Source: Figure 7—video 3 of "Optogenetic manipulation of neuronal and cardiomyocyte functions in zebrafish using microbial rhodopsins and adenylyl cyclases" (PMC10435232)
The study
The authors express light-sensitive proteins (channelrhodopsins, a guanylyl cyclase rhodopsin and photoactivated adenylyl cyclases) in hindbrain neurons or heart muscle cells of zebrafish larvae, and test what light then does to swimming or to the heart.

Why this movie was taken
It tests bPAC, a bacterial enzyme that makes cAMP under blue light, in cardiomyocytes. The 4-day-old larva, Tg(myl7:GAL4FF);Tg(UAS-hsp70l:bPAC-MT-T2A-tDimer, myl7:mCherry), lacks melanophores and is embedded in agarose. An area of 0.17 × 0.25 mm including the entire heart receives 470 nm light (0.5 mW/mm²) for 5 s; a blue circle marks this period. Single grey panel from an infrared camera (capture 67 fps); brightness is not a calcium or cAMP signal. The label "bPAC-MT" names the tool. The printed clock runs from about −2 s to 60 s; zero is probably light onset, but this is not stated. No scale bar.

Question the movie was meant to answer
Does the heartbeat change when bPAC in the heart muscle is illuminated, and if so, how and when?

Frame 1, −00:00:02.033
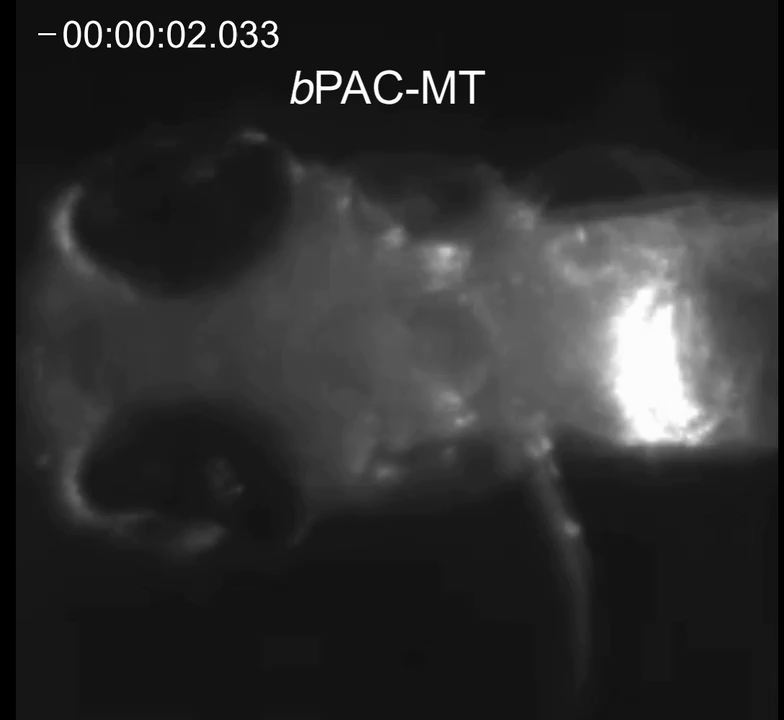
The system is the two-chambered heart of a 4-day zebrafish larva. Pacemaker cells at the venous inflow start each beat; excitation spreads through the atrium, pauses at the atrioventricular canal, then drives the ventricle, and calcium entry in each myocyte triggers contraction. At this age hearts typically beat about two to three times per second. cAMP normally tunes this cycle: β-adrenergic signalling raises it, acting on pacemaker HCN channels and, through PKA, on calcium channels and calcium handling. bPAC bypasses the receptors, so blue light should make cAMP directly inside the cardiomyocytes. Faster beating is the simple prediction, but an abrupt, heart-wide rise could also disturb calcium cycling or conduction and slow or stop the beat.

The larva is now in its baseline state, two seconds before clock zero, with no stimulus circle, so bPAC should be close to its dark activity. The eyes stay dark because retinal pigment remains, while the trunk lacks melanophores and is open to view. The heart probably lies in the midline between the eyes and the pectoral fins, near a faint rounded outline; the intensely bright patch behind the fins is probably reflective tissue over the yolk and gut, not heart activity. One frame cannot show rate or rhythm.

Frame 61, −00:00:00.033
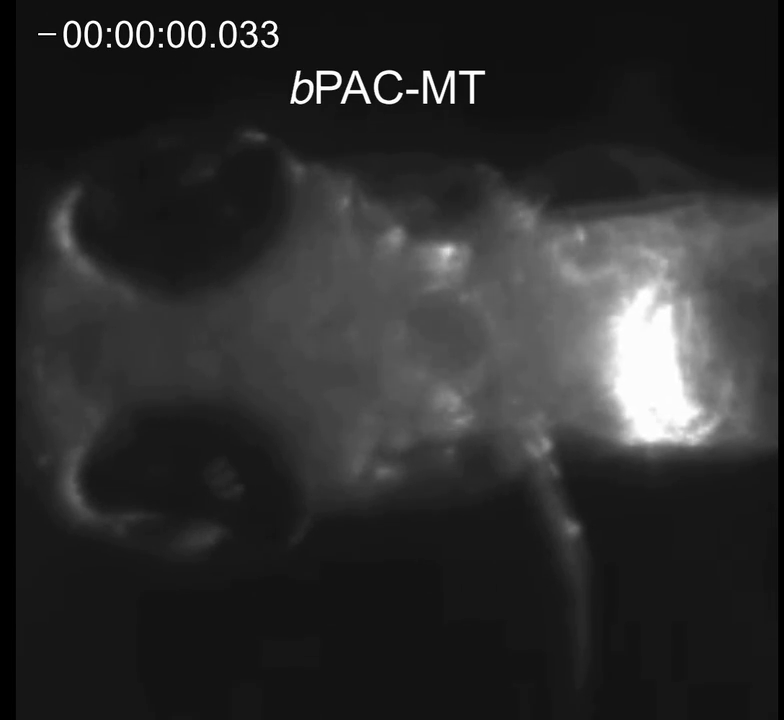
The heart is beating steadily under its own pacemaker before any light arrives, at about 2.5 beats per second. Over these two seconds the rounded dark area in the midline, between the eyes and pectoral fins, changes shape about every 0.4 s: it turns flatter and wider, then fuller and sharper, and is nearly round again now. The eyes and fin hold still, so this is local movement of the heart rather than a shift of the larva, which supports the earlier guess about where the heart lies. The dark area is probably a blood-filled chamber whose outline changes as it fills and empties, but atrium and ventricle cannot be separated with confidence. A second moving zone lies just ahead of it, toward the eyes, where tissue brightens and darkens with some beats, probably another part of the heart or its outflow.

No stimulus circle has appeared, so any bPAC activity in the dark is compatible with a rate in the normal range for this age. Two seconds hold only about five beats, which gives a usable baseline rate but a weak baseline for beat strength.

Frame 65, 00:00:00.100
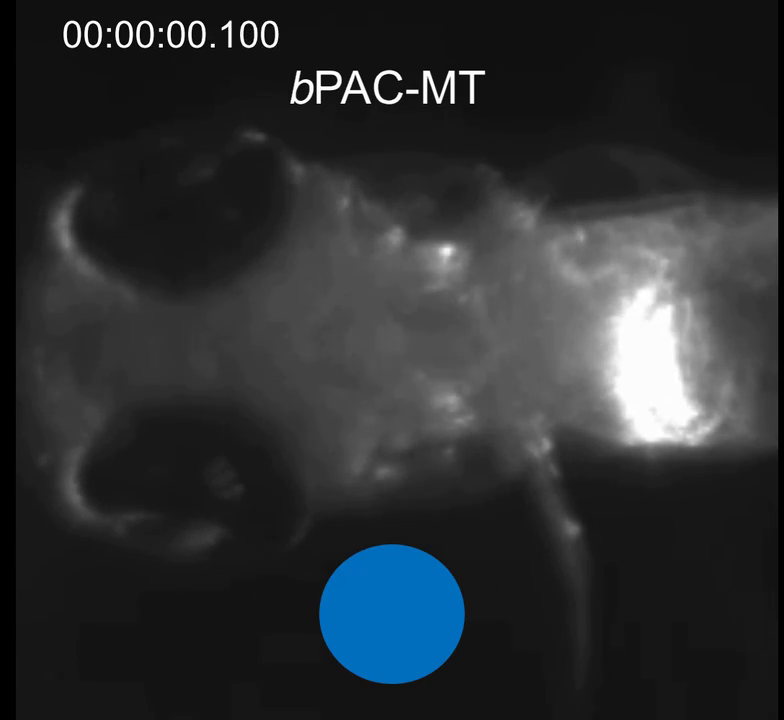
Blue light has now reached the heart: the stimulus circle is on at 0.100 s and was absent at −0.033 s, confirming that clock zero is essentially light onset. The circle only marks the light period; the light itself is aimed at the heart. In the cardiomyocytes, bPAC's flavin-binding BLUF domain should be absorbing light and switching on the attached cyclase, which converts ATP to cAMP.

The heart is still moving. The rounded dark area in the midline has become fainter, flatter and less sharply bounded within 0.13 s, while the eyes and fin stay still. This resembles the changes seen before light, so it is most simply part of an ordinary beat, probably a chamber emptying. An effect of cAMP is unlikely this early: known bPAC turnover is slow, and cAMP must accumulate before it acts on HCN channels or through PKA. Any response should therefore lag the light, and could outlast it, because bPAC's active state decays over seconds after illumination.

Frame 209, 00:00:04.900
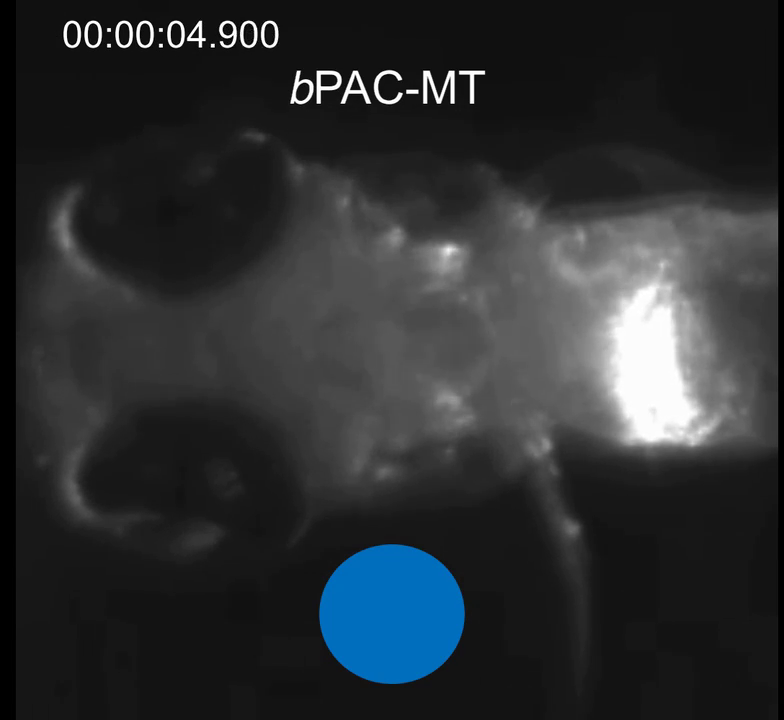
The heart keeps beating regularly through nearly the whole light pulse, still at about 2.5 beats per second, so almost 5 s of bPAC activation has neither stopped it nor measurably changed its rate. The dark midline chamber goes through its full cycle of flattening and refilling about every 0.4 s, with shape changes at least as large as before light and no lasting dilation or contraction. The early acceleration that cAMP would predict is not visible; a change of a few per cent would be too small to see in so few beats.

Underneath, cAMP is probably accumulating in the myocytes faster than phosphodiesterases degrade it, and beginning to engage HCN channels and PKA. Unlike a channelrhodopsin, bPAC passes no depolarizing current itself, so the absence of an immediate stop fits a slower second-messenger route. The pulse is about to end, but the cAMP need not fall at once; the following seconds are the real test.

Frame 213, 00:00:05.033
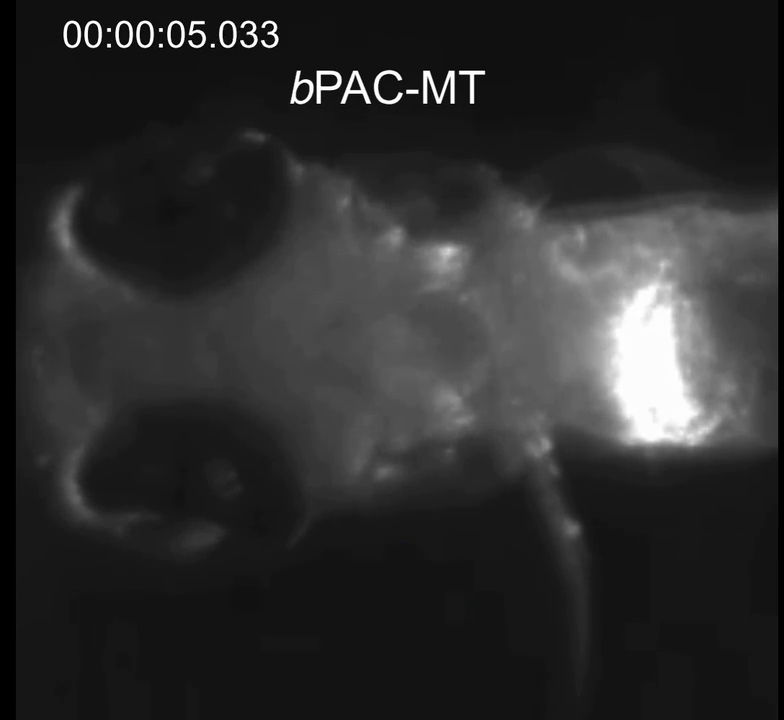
The blue light has just ended: the stimulus circle is present at 4.900 s and gone at 5.033 s, matching a 5 s pulse from clock zero. The heart has not stopped with it. Within this 0.13 s the tissue beside the dark midline chamber, on the side toward the eyes, has brightened slightly and the chamber's outline has shifted, while the eyes and fin stay still. That is most simply part of a beat, though the change is small and says nothing about rate or strength.

Inside the cardiomyocytes, switching off the light stops new photoactivation, but bPAC molecules already in the lit state should keep making cAMP; in other work this state decays over roughly 10–20 s. cAMP then falls only as phosphodiesterases degrade it, and PKA's targets must be dephosphorylated as well. The signal may therefore still be rising, so a change in the beat could first appear in the dark.

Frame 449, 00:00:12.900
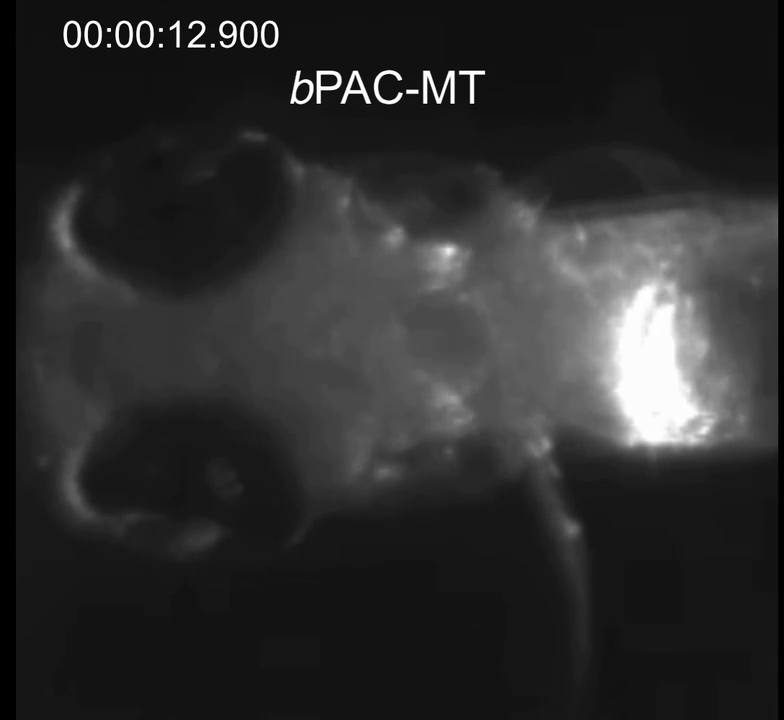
The heart goes on beating almost 8 s after the light ended, but its pacemaker has begun to slow slightly. The dark midline chamber still fills and empties with each beat; the rate is about 2.5 per second from 5 to 8 s and about 2.35 per second from 8 to 12 s, and the shape changes of the chamber become smaller. There is no pause, no acceleration and no lasting dilation.

In the cardiomyocytes, bPAC's active state has probably only partly decayed: in neurons, a cAMP-gated current driven by a brief bPAC flash takes about 10 s to fall by half (PMC8522238). cAMP and PKA phosphorylation may therefore still be raised. A slow downward drift after the light, rather than a step during it, fits a build-up of downstream effects better than direct light action on excitability, though the movie does not report cAMP.

The bright tissue behind the fins gradually changes texture while the eyes and fin hold still; gut movement is a plausible cause, and this is not evidence of a cardiac response.

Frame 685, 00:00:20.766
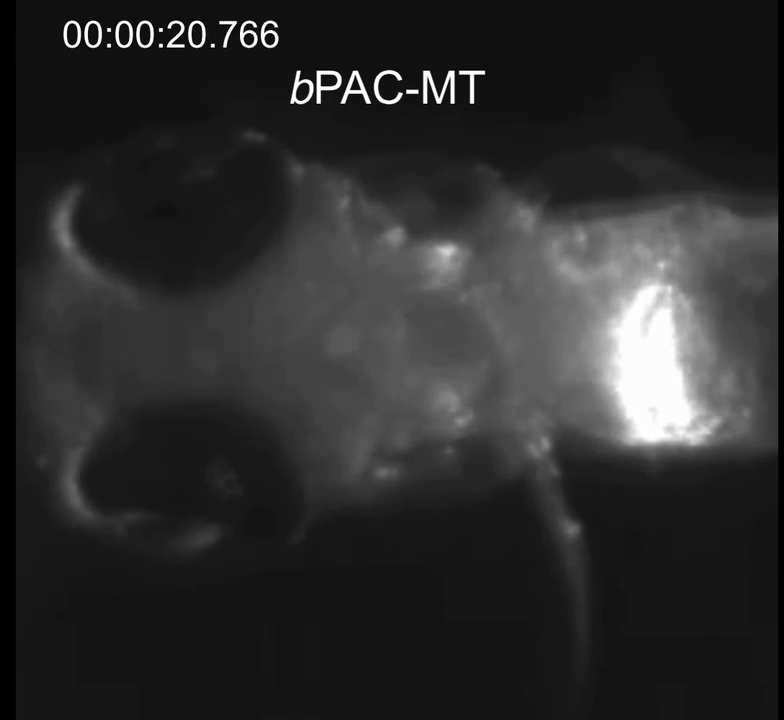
The heart keeps beating but continues to slow and weaken, almost 16 s after the light ended: about 2.2 beats per second from 12 to 15 s and about 2.1 from 15 to 20 s. The dark midline chamber still pulses with each beat, less strongly than during the light. Just ahead of it, toward the eyes, a small patch alternates between dark and pale until about 15 s, then stays pale with only slight flicker. It may be the ventricle or outflow region, no longer filling with enough light-absorbing blood to darken, while the chamber behind, perhaps the atrium, still beats. If so, the two parts of the heart are not losing strength together; a change in its position or tilt could also contribute. From about 15.5 s tissue at the fin base also starts to twitch irregularly, probably from body-wall, gill-cover or fin muscle.

Much of the bPAC has probably returned to its dark state, leaving phosphodiesterases and phosphatases to clear cAMP and its downstream effects, yet the beat is slower than before light. A delayed potassium current restraining the pacemaker, or altered calcium handling, could do this; the movie cannot tell.

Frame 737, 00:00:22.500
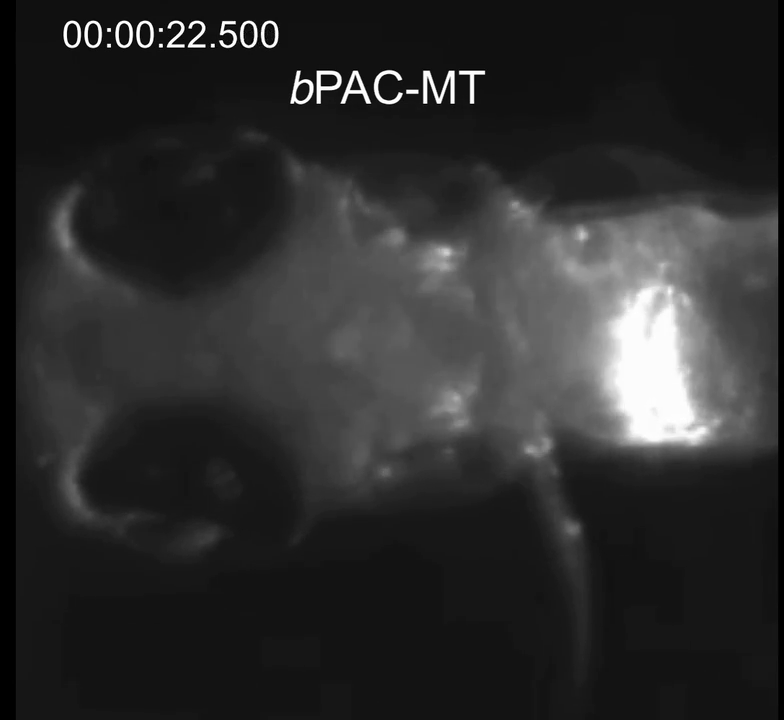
The heart is still beating, slowly and weakly, and muscles around it now begin to pull. From 20.766 to 22.233 s the rear chamber stays broad and the pale patch ahead of it persists, but the chamber's interior still lightens and darkens near 21.0, 21.5 and 22.0 s, or about two beats per second. There is therefore no arrest here; each beat is small enough that the outline alone looks almost still.

By 22.500 s the chamber's rear boundary has drawn toward the head and a dark band lies between it and the fins. The fin base and the bright tissues flanking the heart jump at the same moment, far more than in any beat so far, so contraction of throat, gill-cover or shoulder-girdle muscle is the likelier cause.

The broad chamber between small beats suggests a heart that relaxes and fills but ejects little. Slowing is the opposite of cAMP's usual acceleration; pacemaker suppression, conduction failure or altered calcium handling could each cause it, and the movie cannot separate them.

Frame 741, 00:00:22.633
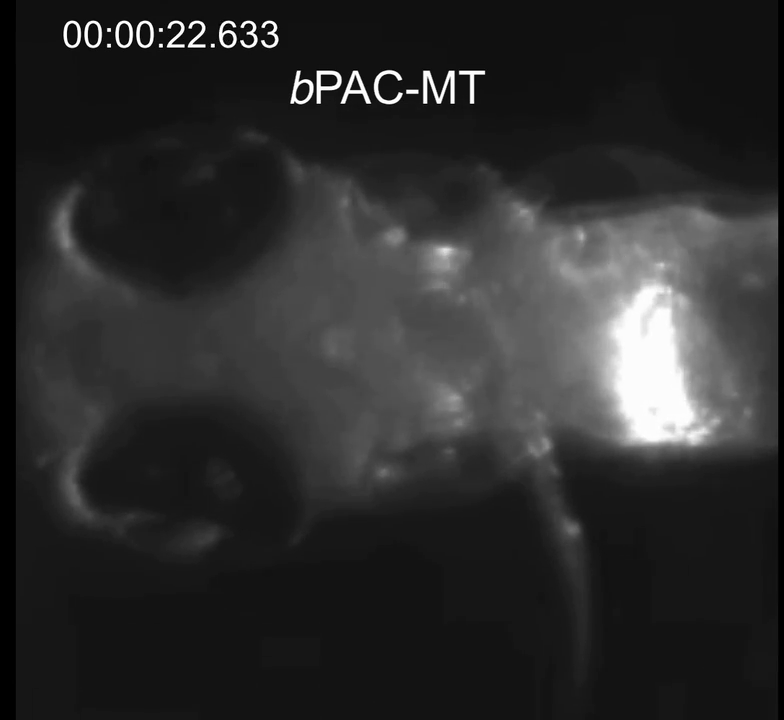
The tissue between the heart and the fins springs back within 0.13 s: the dark band seen at 22.500 s has nearly gone, and the rear chamber is again broad, with its rounded boundary toward the fins. The movement extends beyond the heart. The paired bright tissues flanking it, the fin base and the front of the gut region all shift or change shape together while the eyes stay still. A brief contraction of skeletal muscle in the throat or shoulder region, then recoil, is the best explanation.

The weak heartbeat of about two per second seen just before probably continues underneath, but this much larger movement hides it, so the rate cannot be followed here. bPAC is expressed in cardiomyocytes, not skeletal muscle, so the pull itself is not a direct effect of the enzyme.

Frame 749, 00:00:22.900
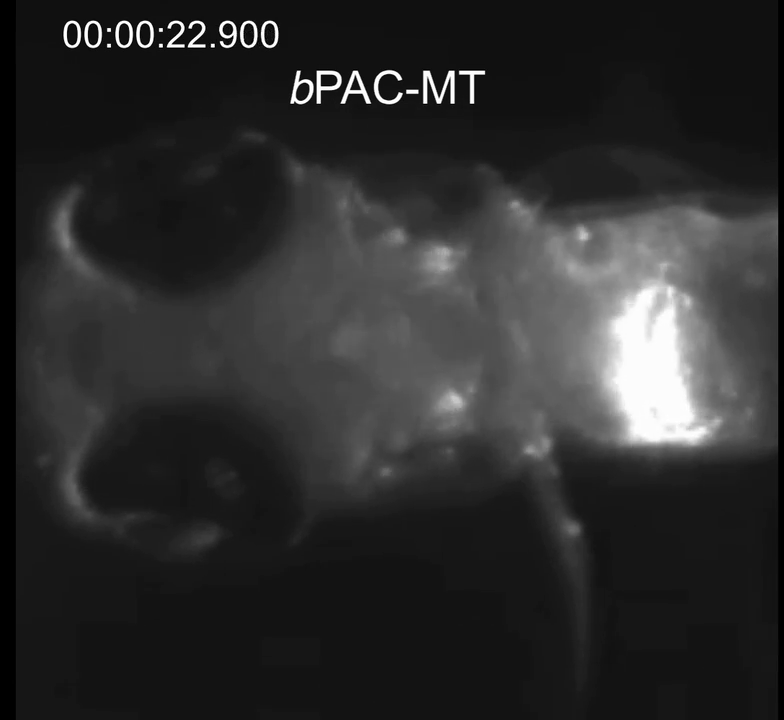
The muscles around the heart contract again, so the movement is repeated. The rear chamber is still broad at 22.766 s, but by 22.900 s its rear boundary has drawn toward the head and the dark band between it and the fins has returned, much as at 22.500 s. The flanking bright tissues, fin base and front of the gut region change with it, while the eyes hold still.

The 0.4 s separation is close to the interval of the heart's original beat, but the heart had slowed to about two small beats per second just before, and such broad, paired movement more likely comes from throat, gill-cover or shoulder-girdle muscles pulling on the heart's surroundings. The pale patch ahead of the chamber looks larger but persists, giving no clear sign of filling followed by emptying. The heart is mainly being carried passively in this view; a small beat of its own could be hidden in the movement.

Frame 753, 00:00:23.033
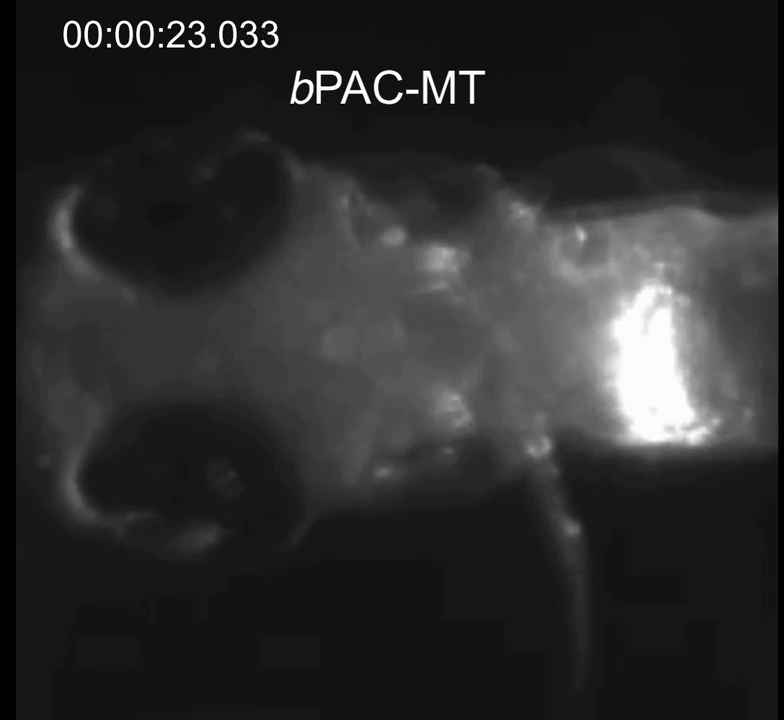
The tissue around the heart recoils a second time. Between 22.900 and 23.033 s the dark band behind the chamber mostly fades and the rear chamber regains a broad, rounded boundary toward the fins. The paired bright tissues beside it, the fin base and the front of the gut region return with it, much as at 22.633 s, while the eyes barely move. Two pull-and-recoil cycles about 0.4 s apart suggest repeated throat, gill-cover or shoulder-girdle movement, though two cycles do not establish a rhythm.

The pale patch ahead of the chamber shifts slightly toward the head but persists, so there is still no clear exchange of blood between chambers. The chamber returns to a filled, relaxed outline each time the muscles let go, so the heart is not held in contraction. Whether its weak beat continues during the pulls cannot be seen.

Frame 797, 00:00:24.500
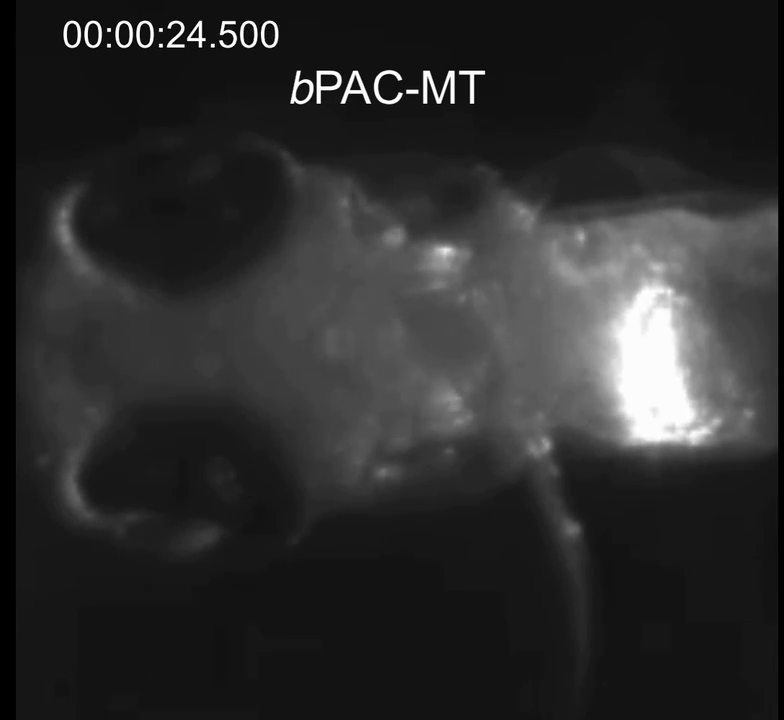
The surrounding muscles pull a third time, later than before, and between pulls the heart stays filled with little visible beating. From about 23.2 to 23.7 s the rear chamber is broad and dark with only faint changes, a quiet stretch of about 0.5 s, no longer than one interval of the slowed beat, so it is not evidence of arrest. At 23.833 s the dark band behind the chamber begins to open; at 23.966 s it is fully open, with the flanking bright tissue and fin base displaced, and by 24.1 s most of this has recoiled. This peak comes about 1.1 s after the last, against 0.4 s between the first two, so the pulls are unevenly spaced, which fits occasional throat, gill-cover or shoulder-girdle contractions better than a heartbeat.

By 24.233–24.500 s the rear chamber is darker and more sharply oval, while the pale patch ahead has faded. Blood may be collecting in a relaxed chamber, or a weak beat may have redistributed it; a small change in viewing angle could also contribute. PKA phosphorylation could outlast the cAMP rise and still be suppressing the pacemaker or conduction, but the movie does not report it.

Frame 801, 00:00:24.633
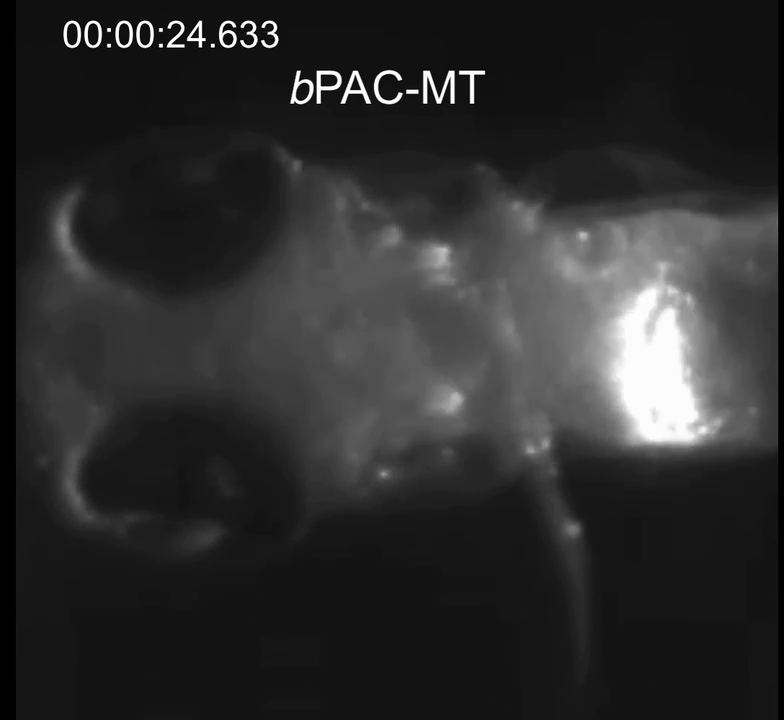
Muscles around the heart pull a fourth time. Between 24.500 and 24.633 s the rear chamber's boundary slants and draws toward the head, a pale strip and dark wedge open between it and the fins, and the bright tissue on both flanks sharpens together. The fin base and front of the gut region change too, while the eyes barely move. That spread fits throat, gill-cover or shoulder-girdle contraction better than a heartbeat.

This pull starts 0.8 s after the third, and no other pull falls between them, so the bout is irregular rather than a steady breathing-like rhythm.

The chamber remains dark, with no clear transfer of blood forward. The weak, slow beat could be hidden in this movement, so the heart's own activity cannot be judged here.

